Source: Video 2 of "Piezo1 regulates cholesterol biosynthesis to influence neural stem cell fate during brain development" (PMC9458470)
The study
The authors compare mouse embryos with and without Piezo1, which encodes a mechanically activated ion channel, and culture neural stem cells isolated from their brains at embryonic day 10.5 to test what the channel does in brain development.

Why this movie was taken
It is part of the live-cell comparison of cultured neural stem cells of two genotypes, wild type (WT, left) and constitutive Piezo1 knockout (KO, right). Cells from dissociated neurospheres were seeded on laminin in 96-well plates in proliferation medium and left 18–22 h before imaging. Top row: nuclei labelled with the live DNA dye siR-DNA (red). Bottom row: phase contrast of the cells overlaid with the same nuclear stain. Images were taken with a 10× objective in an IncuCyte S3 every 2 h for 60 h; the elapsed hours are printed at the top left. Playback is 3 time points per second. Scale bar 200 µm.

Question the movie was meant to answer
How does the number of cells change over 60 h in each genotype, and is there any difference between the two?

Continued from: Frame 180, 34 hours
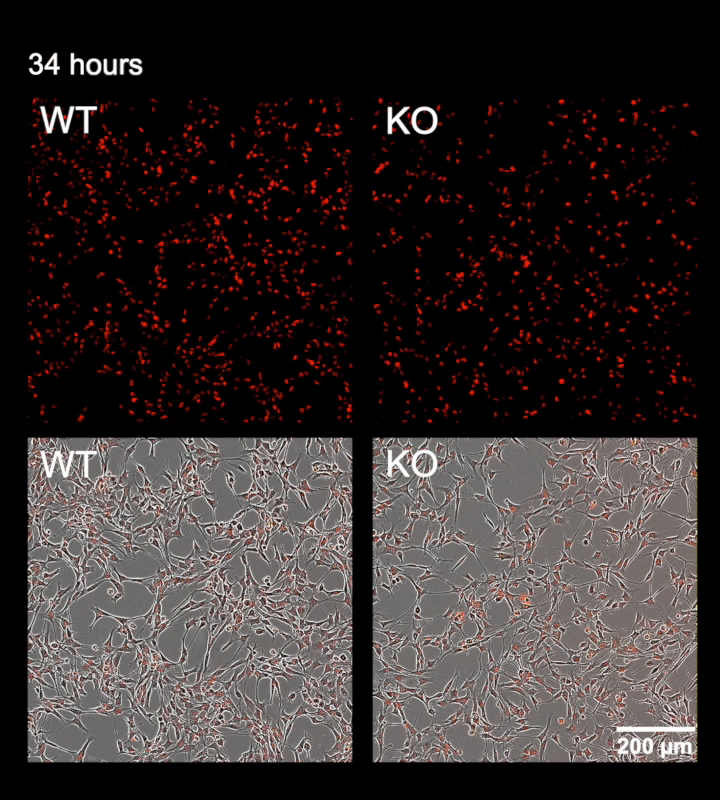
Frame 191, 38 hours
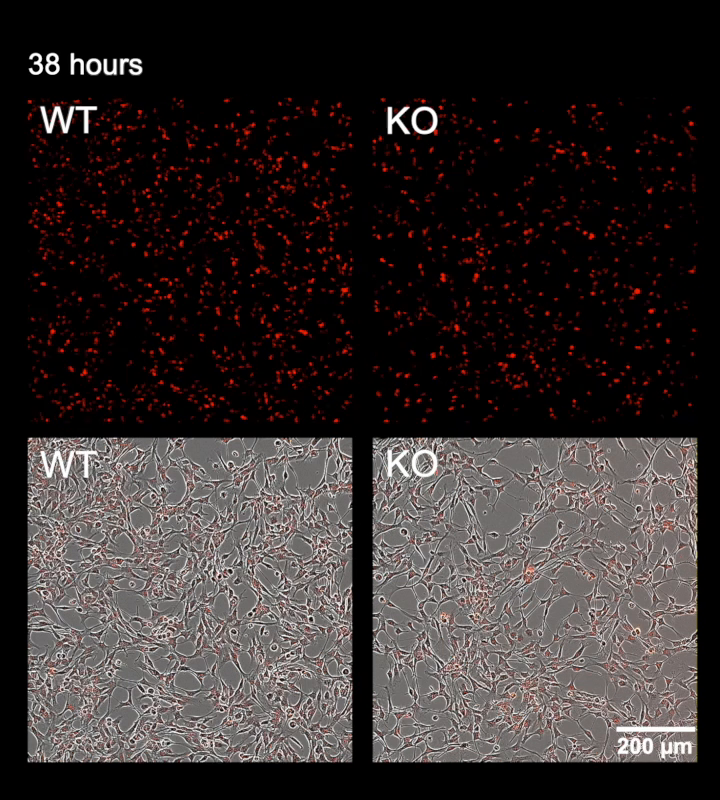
WT progenitors now fill in most of the laminin they had left bare, and their number appears to keep rising, while KO cells mainly regroup. By 36 h the WT band through the middle has loosened and cells have crossed the former central gap. By 38 h they form a fine mesh with mostly small openings, and nuclei are visibly more numerous across much of the field. Crawling explains the evenness; net proliferation is the likeliest source of the extra cells, though some may have immigrated. Scattered rounded WT cells are conspicuous at 38 h, and some may be mitotic, but others could be detaching or dying.

KO cells gather left of centre and in the lower field, reopening large gaps above and to the right, with little net change in nuclei. Two strongly stained KO bodies move only tens of micrometres, so field displacement cannot explain this regrouping. The WT lead widens, but lower KO division, greater loss and emigration remain possible.

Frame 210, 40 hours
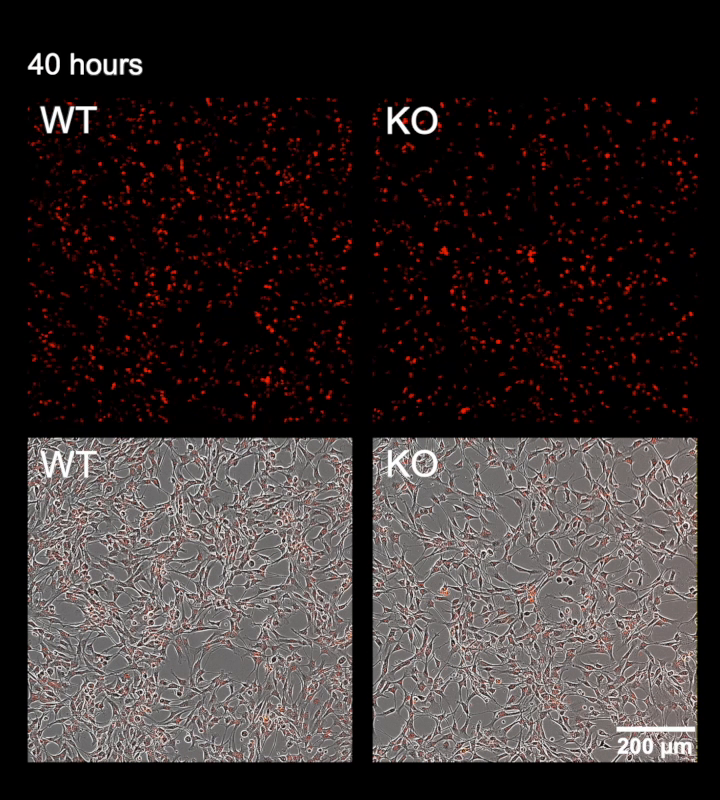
KO progenitors now recolonise the laminin they had left bare, while WT cells reopen a gap, so the pattern of crowding partly reverses within 2 h. KO cells leave their lower-field cluster and spread up and to the right, where spindle-shaped cells and thin processes now break the large openings into smaller ones. WT cells crowd the upper left and lower left, leaving a bare patch below centre edged by long processes. Crawling and pulling on neighbours probably drive both changes, and WT cells evidently still move freely at this density.

KO nuclei look modestly more numerous and WT nuclei about steady, so WT's lead no longer widens as it seemed to at 38 h. Immigration could account for much of the KO rise, but division may contribute.

A few rounded, weakly stained cells sit together in a KO gap; they may be mitotic, stressed or detaching. The strongly stained KO clumps persist near the middle, probably dying cells or aggregates.

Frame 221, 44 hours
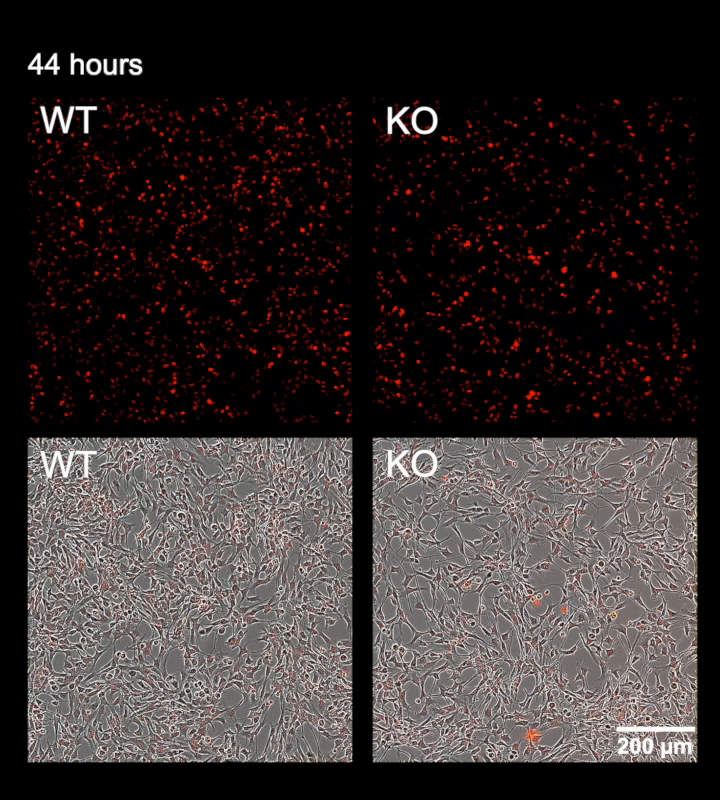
Progenitors of both genotypes add cells and close gaps over these 4 h. At 42 h WT cells cover the bare patch of 40 h while another gap opens right of centre; by 44 h that too is largely bridged and nuclei are about 14% more numerous. As the gaps shrink without obvious thinning elsewhere, net proliferation is the likeliest cause, though immigration is possible. Clusters of rounded WT cells low in the field may include mitoses, but shape cannot exclude detachment.

KO cells thin out in the upper field by 42 h and pack below, then partly refill it by 44 h, leaving gaps right of centre. Their nuclei rise by about 10–12% and their bare laminin nearly halves, so KO cells nearly keep pace here. WT stays about 30% ahead, a lead carried over from earlier rather than gained in this interval. KO growth is therefore not blocked without PIEZO1.

A large KO clump appears at 42 h near the lower right; a similar one lies nearly 300 µm away at 44 h. Smaller clumps near the middle move much less, so field displacement cannot explain this: it probably drifted, or these are two aggregates.

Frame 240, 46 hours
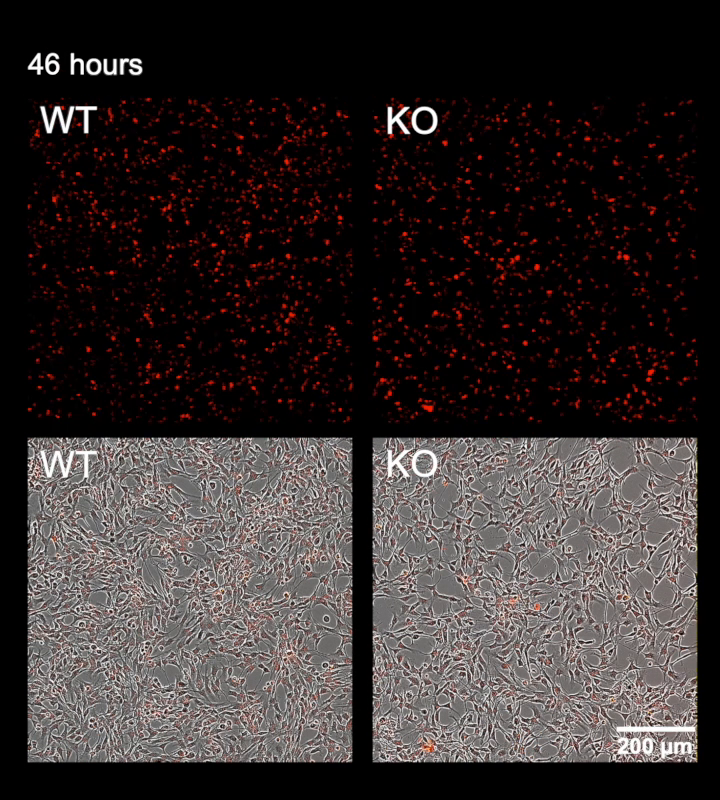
KO progenitors recolonise much of the laminin they left bare right of centre at 44 h, but open as much elsewhere. Spindle-shaped cells now fill the central and lower gaps as a branched mesh, while open patches lie toward the upper right and at the sides, so the total bare area does not shrink. KO nuclei look more evenly spread and only about 4% more numerous, so crawling explains most of this, with some division or immigration possible.

WT progenitors close their lower gaps, where many line up in parallel, but open a bare patch near the right edge. Their nuclei change little and still outnumber KO by about 25–30%, so the lead persists without widening. The rounded WT cells clustered low in the field at 44 h are no longer recognisable as a group; they may have divided and re-spread, or detached.

A similar large KO clump now lies about 270 µm farther along the same direction, while smaller clumps near the middle shift much less. This favours one weakly attached aggregate drifting over two separate ones.

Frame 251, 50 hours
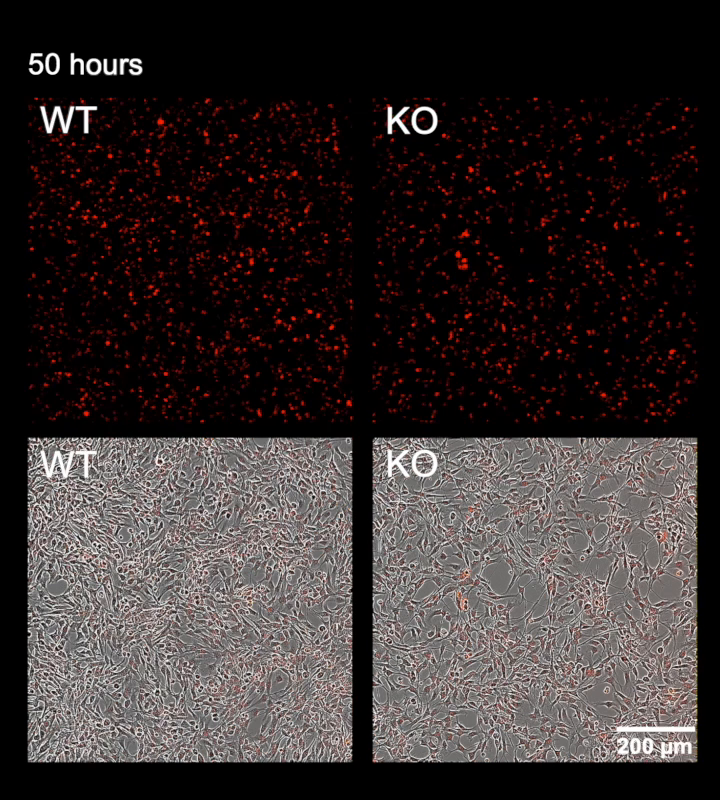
WT progenitors now approach confluence, and net proliferation remains the likeliest cause. By 48 h they have closed most of the gaps of 46 h, including the bare patch near the right edge. By 50 h they pack the left side in parallel arrays, leaving mainly small openings toward the right. Their nuclei are more numerous across much of the field, so reshuffling alone does not explain this. Elongated cells probably align because crowded neighbours restrict one another's direction.

KO cells also seem to increase, with more nuclei than at 46 h, though immigration may contribute. They still have laminin to spare: a large gap in the upper right at 48 h partly fills by 50 h, while others open near the centre and right edge. WT keeps its lead, but KO expansion has not stopped.

The large KO clump has left view by 48 h, fitting continued drift across the nearby edge. Strongly stained bodies near the centre form a tighter group by 50 h, probably an aggregate or dying cells.

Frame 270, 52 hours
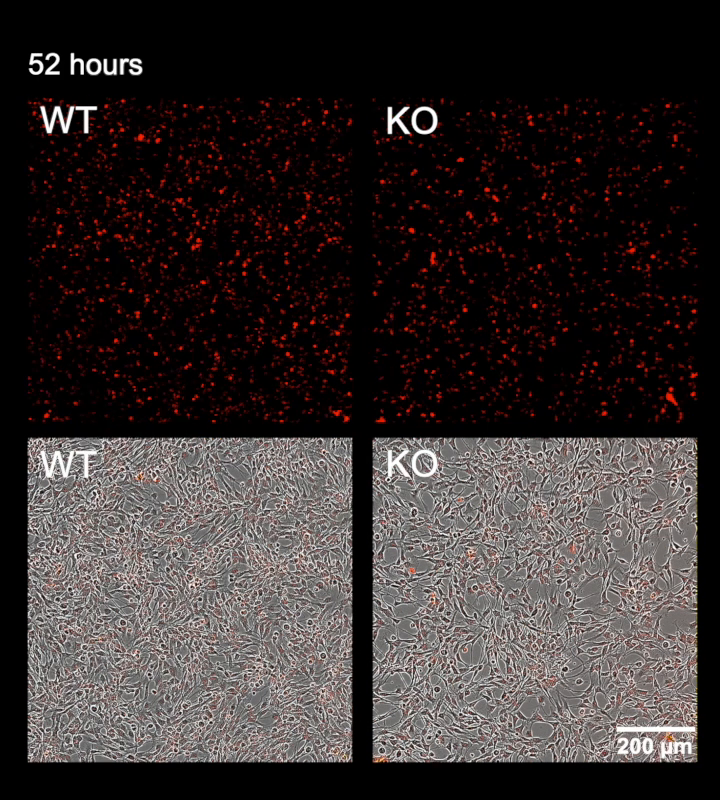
WT progenitors even out their near-confluent layer, while KO progenitors crawl into open laminin. The parallel WT arrays that packed the left side at 50 h loosen, and cells bridge several openings toward the right, leaving only small gaps. Crowding therefore has not locked WT cells in place. Their nuclei are more evenly spread but only steady to slightly more numerous, so redistribution explains this interval better than a burst of division.

KO cells cross the large central gap and form a finer mesh, but keep bare patches toward the right and left edges. KO nuclei perhaps increase slightly, with division and immigration both possible, and WT still clearly outnumbers KO.

The strongly stained KO group near the centre gives way to smaller, scattered bodies, so it was not a stable aggregate. An elongated clump appears near the lower right corner of KO, too large to arise by division in 2 h; it probably drifted in or was dragged in by neighbours.

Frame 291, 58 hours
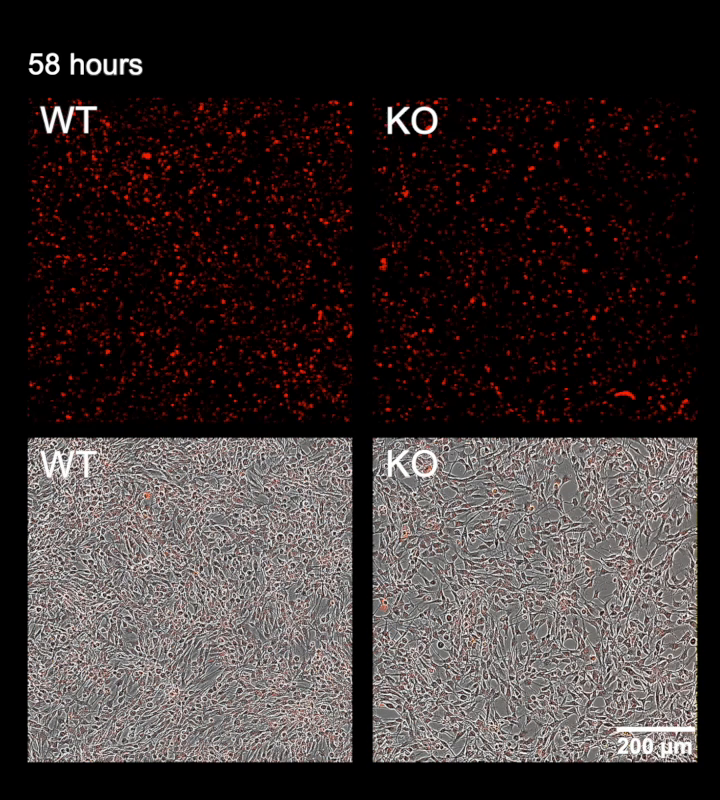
WT progenitors reach near-complete confluence and still appear to gain cells, so net proliferation remains the likeliest cause and crowding has not visibly stopped it. By 56 h they close most remaining openings. By 58 h nuclei are denser across the field, and elongated cells align in curving parallel arrays toward the bottom, probably because packed neighbours constrain one another. Many rounded cells sit in the upper layer; some may be mitotic, others squeezed or detaching.

KO progenitors also fill in, with nuclei modestly more numerous than at 52 h, but they keep bare laminin, mainly toward the upper right and right. Since KO seemed to start ahead, WT's greater net gain fits PIEZO1 supporting expansion, through more division, better survival or retention. One field per genotype cannot separate these or exclude migration.

The elongated KO clump turns from upright to sideways while shifting only about 100 µm, probably a cohesive aggregate or debris swung by neighbouring cells.

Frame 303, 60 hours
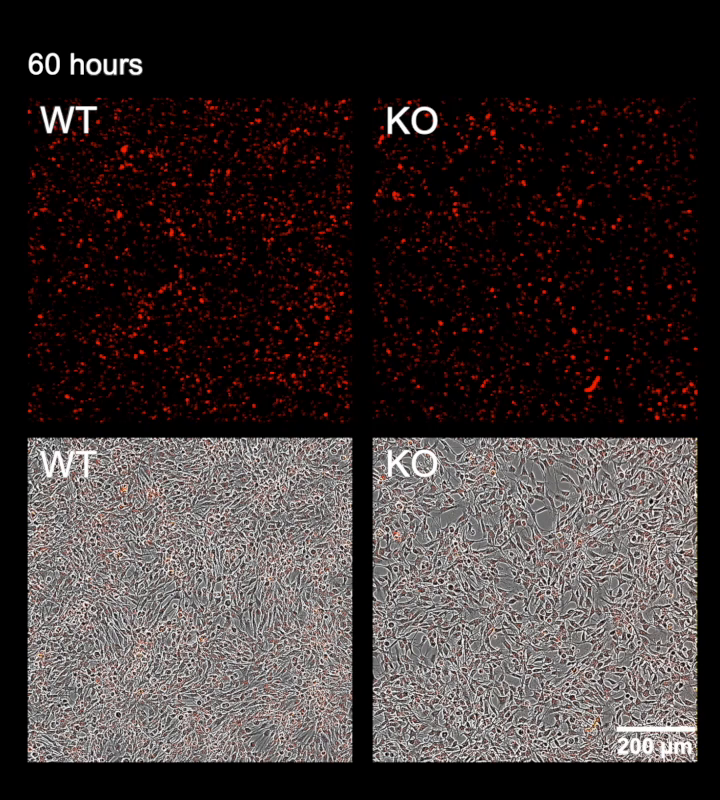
WT progenitors keep changing neighbours inside their confluent layer, so contact has neither frozen them nor visibly reversed their growth. The curving arrays near the bottom give way to upright, parallel groups through the middle, and nuclei are only about 3–4% more numerous. Scattered rounded cells persist among them, still possibly mitotic or squeezed upward.

KO progenitors close most of the bare laminin along the right, while gaps open or widen in the upper middle and left of it. Their nuclei rise by about 7–10%, so division probably adds to crawling and immigration, and KO expansion has not stopped. The elongated clump turns again and shifts about 85 µm, still one cohesive body.

Over 60 h detectable nuclei increase about sixfold in WT and fourfold in KO. PIEZO1 is therefore not essential for expansion, but WT ends about 20–30% ahead despite starting about 15% behind. PIEZO1 probably supports net growth; these single fields cannot separate division from survival, retention or migration, and replicate counts are needed.

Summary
Embryonic neural stem cells grip laminin, pull on it and on one another, and crawl while their population grows. PIEZO1 opens under membrane tension and, in human neural stem cells, turns such traction into local calcium influx [PMC6685976]. At 0 h both genotypes are already spread, spindle-shaped and joined in sparse chains, with KO about 15% ahead in number. Through about 26 h both make and break contacts, opening and recolonising bare laminin within 2–4 h, while nuclei rise steadily beneath this reshuffling. WT draws level with KO at about 22 h, leads by roughly 20% at 28 h and by a third or more at 34–38 h. After that KO roughly keeps pace. WT gaps shrink by 44 h, and the layer is nearly confluent by 50 h and without obvious gaps by about 58 h. KO also fills in but keeps a few small bare patches at 60 h. PIEZO1 is therefore not needed for adhesion, process extension, crawling or expansion, but its loss goes with smaller net growth, through less division, poorer survival or weaker retention.

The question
Nuclear number rises over 60 h in both genotypes, and WT rises more: detectable nuclei per field go from about 180 to 1,100–1,200 in WT (about sixfold) and from about 210 to 900–950 in KO (about fourfold). The late values are minimums, because nuclei become faint and crowded, most of all in WT. The counts double in about 22 h in WT and 27 h in KO over the first 20 h. From 20 to 34 h WT gains about 80% and KO about 30%; from 34 to 60 h both gain about 60–90%. The movie thus partly answers the question: it clearly shows a difference in these two fields. It does not show that the difference holds generally, because there is one field per genotype, cells cross its edges, and aggregates hide nuclei and leave view. Division and death cannot be followed at 2 h intervals. Replicate counts, normalised to each starting number, are needed.

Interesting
1. KO falls behind mainly between about 20 and 36 h, starting when both fields hold about 400 nuclei, and then gains about as fast as WT. Different density therefore cannot explain the start of the split, and PIEZO1 does not simply matter more as cells crowd. A temporary KO slowdown, loss or emigration, or a WT slowdown near confluence later on, could all shape the curves. The timing in these fields is fairly certain, its cause is not. Fit log counts in many fields at several seeding densities, and acutely activate PIEZO1 with Yoda1 or block it with GsMTx4, which is less specific.

2. Individual nuclei dim about threefold in both genotypes and look smaller. KO dims at least as much as WT although it gains fewer nuclei in view, so sharing the siR-DNA among more nuclei is probably not the whole cause; bleaching or efflux could add to it. The dye can damage DNA and arrest cells in G2 in human cell lines [PMC5962532], so it might also slow growth here. The dimming is fairly certain, its cause is not. Compare unstained cultures and a fluorescent histone, with and without an efflux blocker, and add EdU and cleaved caspase-3 staining to separate division from death.

3. Late WT cells form conspicuous parallel arrays that rearrange within hours, but averaged over the field, local alignment at 60 h is about equal in the two genotypes. A PIEZO1 effect on collective alignment is therefore not supported here; the WT arrays may simply be local packing. Confidence is moderate, since fine processes are poorly resolved. Measure alignment and track cells every 5–10 min in density-matched cultures, with PIEZO1 re-expressed in KO.

